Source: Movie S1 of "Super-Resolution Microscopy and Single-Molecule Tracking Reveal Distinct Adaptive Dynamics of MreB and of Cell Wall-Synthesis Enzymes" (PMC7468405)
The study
The authors use super-resolution microscopy and single-molecule tracking in live, rod-shaped B. subtilis to compare the dynamics of MreB, a filament-forming, actin-like protein under the cell membrane, with those of two cell wall-synthesis enzymes, RodA and PbpH.

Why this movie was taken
It is part of the basic description of MreB at the level of whole assemblies, apparently in unstressed, exponentially growing cells. GFP-MreB is made at low level (0.01% xylose) from an extra chromosomal copy, alongside normal MreB. Imaging is TIRF-SIM (resolution about 120 nm), which lights only the part of each cell near the coverslip. There is one panel and one channel, GFP-MreB; the colours, black through red and yellow to white, appear to show increasing intensity. Cell outlines are not marked. Scale bar 2 µm. The printed clock runs 00:00 to 00:58, probably min:s (about 1.9 s per frame over 32 frames); the caption says 2 images per second, so the true interval is unsure.

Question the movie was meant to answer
How do GFP-MreB assemblies behave over time at the surface of growing cells?

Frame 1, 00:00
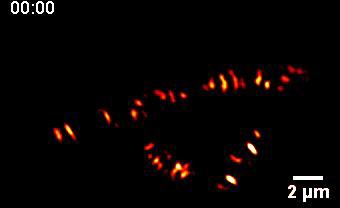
In these rod-shaped cells, MreB, an actin-like protein, polymerises into filaments on the inner face of the membrane. In earlier work, such filaments aligned around the cell's circumference and guided wall-synthesis complexes, in which RodA polymerises glycan strands and a class B transpeptidase, PBP2A or PbpH, links them to the existing wall (PMC11208587). Wall insertion pushes the filaments along, so in other studies their motion stops when synthesis is blocked (PMC5854468). The movie asks whether whole assemblies move, remodel or stay put. GFP-MreB is mixed with normal MreB, so brightness reports only the labelled share.

At the start, MreB is in discrete patches and short filaments rather than a continuous helix or an even coat. The spots line up in rows that probably trace cells or chains of cells, and most elongated assemblies lie roughly crosswise to their row, as expected for circumferential filaments. They range from near-round spots of about half a micrometre to curved filaments of over 1 µm. How long native filaments are is disputed: one study measured under 200 nm in growing cells and micrometre lengths only when MreB over-accumulates (PMC6355991), so the longest bodies here may be several filaments bundled or in line. Brightness differs widely, probably reflecting different amounts of labelled MreB, though depth in the TIRF field also counts. One branched cluster in the lower-left row may be several assemblies lying close together. Gaps do not prove MreB is absent, since only the coverslip-facing surface is lit. A single frame cannot show movement.

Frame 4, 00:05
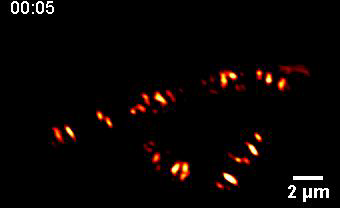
MreB assemblies are already behaving differently from one another: some move or remodel within seconds while others hold position. In the upper row, one compact focus shifts steadily crosswise by about 0.35 µm, roughly 60-70 nm/s if the clock is right. That is faster than the average of about 40 nm/s measured for wall-synthesis-driven MreB elsewhere (PMC11208587), though speeds vary between cells and media, and its crosswise direction fits circumferential motion. The movie does not show the driving force.

Nearby, parallel filaments lose signal along part of their length and leave brighter foci, and further left one filament resolves into two foci across its cell. Filaments may be fragmenting or sliding past one another, or parts may be rotating out of the thin lit layer. The lower-left cluster now resolves into two or three assemblies, supporting the earlier guess. Of the two brightest assemblies, one barely moves, as does the far-left pair. The other, in the lower-right row, keeps one end fixed while the opposite end reaches about 0.25 µm further across the cell, so it lengthens from about 0.9 to 1.15 µm. One faint assembly at the right end lies along its row, an exception to crosswise alignment.

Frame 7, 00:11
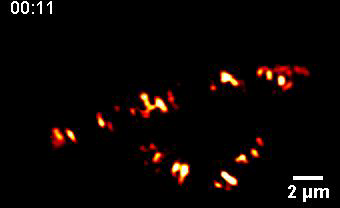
MreB assemblies now travel in opposite directions across the cell surface, and neighbours meet and part within seconds. In the upper row, one filament slides crosswise by about 0.5 µm toward one flank and its signal merges with the adjacent assembly, while a compact focus nearer the right end moves about 0.3 µm the opposite way. Speeds of roughly 50-80 nm/s, if the clock is right, fit independent wall-synthesis complexes pushing each filament, as shown in other studies; a helix turning as one body would fit poorly.

In the middle of that row, a filament lengthens at one end until it appears bridged to its bright neighbour. This could be true joining, or crossing closer than the 120 nm resolution. Elsewhere, the faint lengthwise assembly splits in two.

Signal rises in nearly all cells together, probably from a small focus change, so losses are more telling than gains. One of the two brightest assemblies, stationary before, shortens and dims against that trend, probably rotating out of the lit layer or disassembling. The other keeps extending from one end, now about 1.3 µm, with its opposite end still fixed; fresh polymer or a filament sliding along the bundle could do this.

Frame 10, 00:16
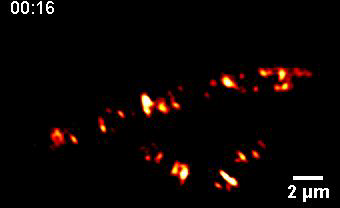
MreB assemblies keep changing partners, and the contact that looked like joining proves short-lived. In the middle of the upper row, the bridge between the two bright assemblies thins until it has almost gone. One member gathers into a compact, bright body as a fainter piece beside it merges in, while the other dims. A brief crossing or close pass now seems more likely than stable joining, though fragmentation could look similar.

Toward the left end, three neighbouring assemblies shift crosswise in the same direction by about 0.35-0.4 µm (60-70 nm/s), including one of the far-left pair that had barely moved. Its partner has spread into a broad cluster with a dim centre. At the right end, the compact focus stretches, then resolves into parts nearer opposite flanks, from sliding apart or splitting.

Small foci appear and brighten in previously dark gaps, probably newly assembled MreB or filaments rotating into the lit layer. The long, bright filament in the lower-right row reaches about 1.5 µm. One end has stayed in place from the start while the other has advanced crosswise at an average of about 30 nm/s, so it is anchored at one end rather than wholly static.

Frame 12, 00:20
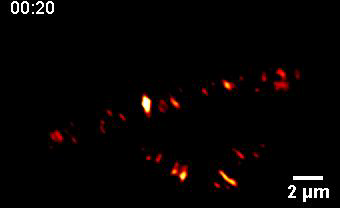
MreB assemblies mostly hold their places while their signal falls across all the cells at once, roughly by half. Synchronised disassembly in separate cells is unlikely, so bleaching of GFP, or a slight change in focus, probably explains most of this. The brightest assembly in the middle of the upper row still looks as bright, but it sits at the top of the display range, which can hide a loss. Its partner fades more than its neighbours and the last of their bridge disappears, so that partner may also be losing MreB or rotating out of the lit layer.

Movement continues beneath the fading. In the upper row, a small focus left of the bright right-hand assembly slides crosswise by about 0.3 µm, while two small filaments further left shift about 0.15-0.25 µm toward the opposite flank. At roughly 40-70 nm/s, this again fits independently driven filaments. In the lower-right row, a filament advances crosswise along its own length, now about 1 µm long and thin.

The long filament beside it thins and dims but keeps its length of nearly 1.5 µm. Its signal is now close to what it was at the start, when it was much shorter, so the earlier lengthening was not just an effect of brightening.

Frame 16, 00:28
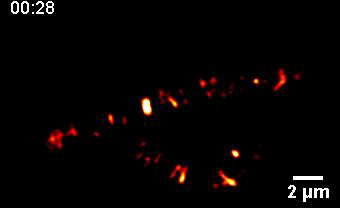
MreB assemblies are changing form in place as well as moving. In the lower-right row, the thin filament that had been advancing crosswise shortens steadily from about 1 µm to a compact focus near 0.6 µm and brightens. Its MreB is probably gathering into a bundle, or one end is leaving the lit layer while the rest comes closer to the glass. In the upper row, a bright assembly right of the middle does the opposite, fading over several seconds to a few faint foci, probably by fragmenting or rotating away.

At the right end, the separated parts meet again as a bent, crosswise filament of about 1.5 µm. The two small filaments left of the brightest assembly keep moving toward the same flank, by another 0.25-0.35 µm (about 35-45 nm/s). That brightest assembly also creeps about 0.15 µm the same way (about 20 nm/s), so a slow shift of this part of the chain may add to their speeds. The long filament in the lower-right row no longer extends; its signal gathers at the fixed end and leaves a fainter arm.

Many foci have regained signal, so a shift in focus now explains the earlier shared dimming better than bleaching does.

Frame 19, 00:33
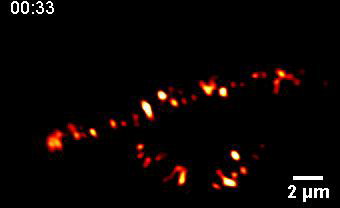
MreB assemblies regain signal across the cells, but a few gain far more than their neighbours. Shared brightening fits another focus shift. Right of the middle of the upper row, though, the faint foci left after the earlier fading become a crosswise filament, then a bright V-shaped body beside a compact focus. Another faint focus, next to the brightest assembly, becomes almost as intense while its neighbouring filament shortens to a spot. MreB may be arriving from the cell's sides or gathering into bundles. The rapid return means the earlier fading need not have been lasting disassembly.

Crosswise motion persists: of the two small filaments left of the brightest assembly, one advances about 0.4 µm (about 75 nm/s) and the other only 0.2 µm, so their speeds now differ. The brightest assembly narrows, tilts and shifts as a whole: both ends move about 0.15-0.2 µm toward the same flank, by slow sliding or a slight shift of the cell. At the right end, the bent filament gains a side arm linking it to a nearby focus, perhaps only overlap. The long lower-right filament keeps its fixed end, which thickens and brightens, while small foci brighten beside it.

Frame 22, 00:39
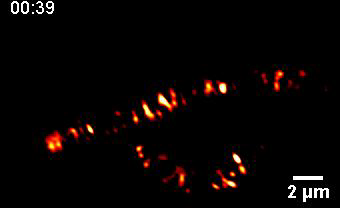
MreB assemblies keep reorganising through brief contacts while neighbours move in opposite directions. Next to the brightest assembly, the focus that had intensified stretches crosswise from about 0.7 to 1.3 µm. It passes through an X-shaped contact with faint MreB beside it, so it probably gains length by overlap or joining rather than by wall-driven sliding alone. The brightest assembly thins and edges only slightly further across.

Further left, a small, fading filament moves about 0.5 µm toward one flank (about 85 nm/s). Followed from 00:16, it has now crossed about 1.4 µm of the surface in 22 s without reversing, at about 60 nm/s. The compact focus beside the former V-shaped body moves 0.2-0.25 µm toward the other flank (about 40 nm/s). The V itself gathers into one body, then dims. At the right end, the side arm breaks into faint foci, so that link was also temporary.

In the lower-right row, the compacted filament lengthens again and advances about 0.2 µm crosswise, almost meeting another assembly end to end. Its earlier compaction was therefore reversible. The long filament there stays anchored but its arm thins; many assemblies look thinner at the end, so focus may contribute.

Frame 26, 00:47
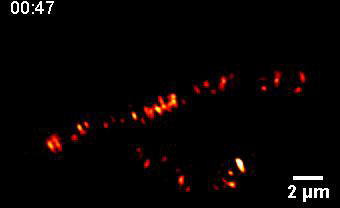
MreB assemblies meet again, and this time one contact persists. In the lower-right row, the advancing filament closes on its neighbour, and their separate signals become one bright, crosswise body of about 1.4 µm within four seconds. Over the whole interval its trailing end moves about 0.4 µm (50 nm/s) while the leading end barely shifts, so the body has shortened to about 1 µm; the filament probably slid alongside or bundled with its neighbour. Fusion and overlap below 120 nm look alike. Beside it, the long filament loses its faint arm and only the anchored end, 1 µm or less, remains.

In the middle of the upper row, the long assemblies shorten and become bridged by strengthening MreB between them, giving a zigzag chain. To their right, the former V stretches obliquely and breaks into foci, while its compact neighbour dims and elongates. Most assemblies fade near the end, so focus or bleaching contributes, but the merged body stays bright.

Near the left end, two neighbours move toward opposite flanks, each by about 0.4 µm, again consistent with independent driving. The adjacent far-left cluster briefly forms a ring, then resolves into parallel crosswise filaments, so even assemblies that stay in place rearrange internally.

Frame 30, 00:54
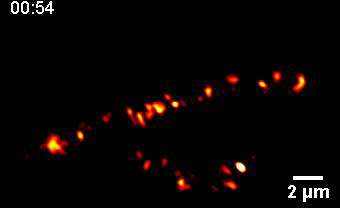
MreB assemblies separate and reconnect while several filaments slide crosswise. In the middle of the upper row, the zigzag chain resolves into separate filaments, so its bridges were temporary. Its right-hand member splits into a bright focus and a fainter one. Beside the chain, a faint focus advances about 0.4 µm from one flank and lengthens into a thin crosswise filament, by growing or rotating into the lit layer.

One focus near the left end and two right of the middle move steadily 0.45-0.6 µm toward the same flank (65-85 nm/s), while a right-end focus shifts about 0.25 µm the other way, so cell drift alone cannot explain the motion. The neighbouring crosswise filament right of the middle becomes a lengthwise body, probably through rearrangement.

At the far right, two assemblies reconnect as a bent filament. The merged lower-right body persists and compacts to about 0.7 µm, favouring bundling over a brief crossing. Shared dimming reverses at the end, again suggesting focus, which may also exaggerate the far-left cluster's apparent merging.

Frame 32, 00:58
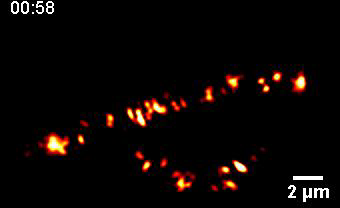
MreB assemblies are still remodelling as the movie ends, some losing signal while most gain it. The shared brightening fits another focus shift and makes many bodies look larger, so changes against that trend are more telling. Right of the middle chain, a bright focus fades into two faint ones, probably by fragmenting, losing MreB or rotating out of the lit layer. Near the right end, an oblique assembly resolves into two foci about 0.6 µm apart.

Crosswise motion continues: near the left end a focus shifts about 0.25 µm toward one flank (about 70 nm/s). Right of the middle, a compact focus stretches crosswise into a two-lobed filament. The merged lower-right body remains single; it looks about 0.2 µm longer, though the brightening may exaggerate this. Persistence for over 10 seconds still favours bundling.

Across this minute, MreB forms separate, mostly crosswise assemblies, some mobile in opposite directions, others slow or anchored at one end, that change shape and partners within seconds. Signal ends above its starting level after two dips, so net bleaching is small. Wall synthesis probably drives the steady sliding, but was not tested here.

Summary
MreB polymerises into membrane-bound filaments that, in earlier work, align around the cell and guide wall-synthesis enzymes, whose activity pushes the filaments along. At 00:00, MreB forms separate, mostly crosswise spots and short filaments. By 00:05-00:11, some slide crosswise, neighbours going toward opposite flanks at roughly 50-80 nm/s if the clock is right, while others barely move. One small filament crosses about 1.4 µm between 00:16 and 00:39. A long lower-right filament extends from one fixed end to about 1.5 µm by 00:16 and loses its arm by 00:43. Contacts form and break: a bridge in the upper row is lost by 00:18. By 00:28, another lower-right filament has compacted; it later lengthens and, by 00:47, has become one body with its neighbour, still single at 00:58. A bright upper-row assembly fades by 00:28, and signal returns there by 00:33. The zigzag chain at 00:47 separates by 00:54. Shared dimming and brightening probably reflect focus, since signal recovers fully. Wall synthesis probably drives the steady sliding, while remodelling may combine overlap, bundling, polymer turnover and rotation into or out of the lit layer.

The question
Partly answered. GFP-MreB assemblies are discrete and dynamic: many move crosswise, some stay nearly in place, and shapes and partners change within seconds. Opposing motion at 00:05-00:11 and 00:47-00:54 argues against one rigid, turning helix and against drift as the sole cause, although the left-hand cells seem to shift slowly (perhaps 20 nm/s at times), which may bias individual speeds. Speeds exceed the roughly 40 nm/s average measured elsewhere (PMC11208587), and would be far higher if frames were 0.5 s apart, so the printed clock is the more plausible. Remodelling is clearest at 00:16, 00:28 and 00:47. The movie cannot separate fusion from overlap below 120 nm, or disassembly from rotation out of view. Unmarked outlines, unsure timing and focus changes limit measurement. It has no RodA or PbpH signal and does not test what drives motion.

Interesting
1. A long lower-right filament keeps one end within about 0.1 µm for the whole minute, while the other advances at about 30 nm/s until 00:16 and the arm later fades. One filament may slide along a paused one, or polymer may grow from a fixed bundle. In other work, filaments pause when opposing synthesis complexes compete (PMC11208587). The fixed end is fairly certain; the cause is a guess. Two-colour tracking with RodA or PbpH, with and without synthesis inhibitors, would test this.

2. The far-left cluster begins as a pair of filaments, one of which broadens by 00:16. The cluster forms a ring at 00:41, resolves into parallel filaments by 00:47 and is one large, bright body at 00:58. MreB may exchange between closely packed filaments at a preferred site. Confidence is low, because focus changes brightness. Photobleaching recovery, with membrane and division-site markers, would help.

3. A lower-right filament compacts by 00:28, lengthens, then joins its neighbour in a body lasting over 10 seconds, its trailing end advancing steadily at about 40-50 nm/s. Purified MreB forms bundles that branch and fuse (PMC7641798), so reversible bundling is plausible, with moderate confidence; overlap remains possible. Two-colour MreB single-molecule imaging, with a focus-locked, faster recording and an interaction-defective mutant, could separate these.

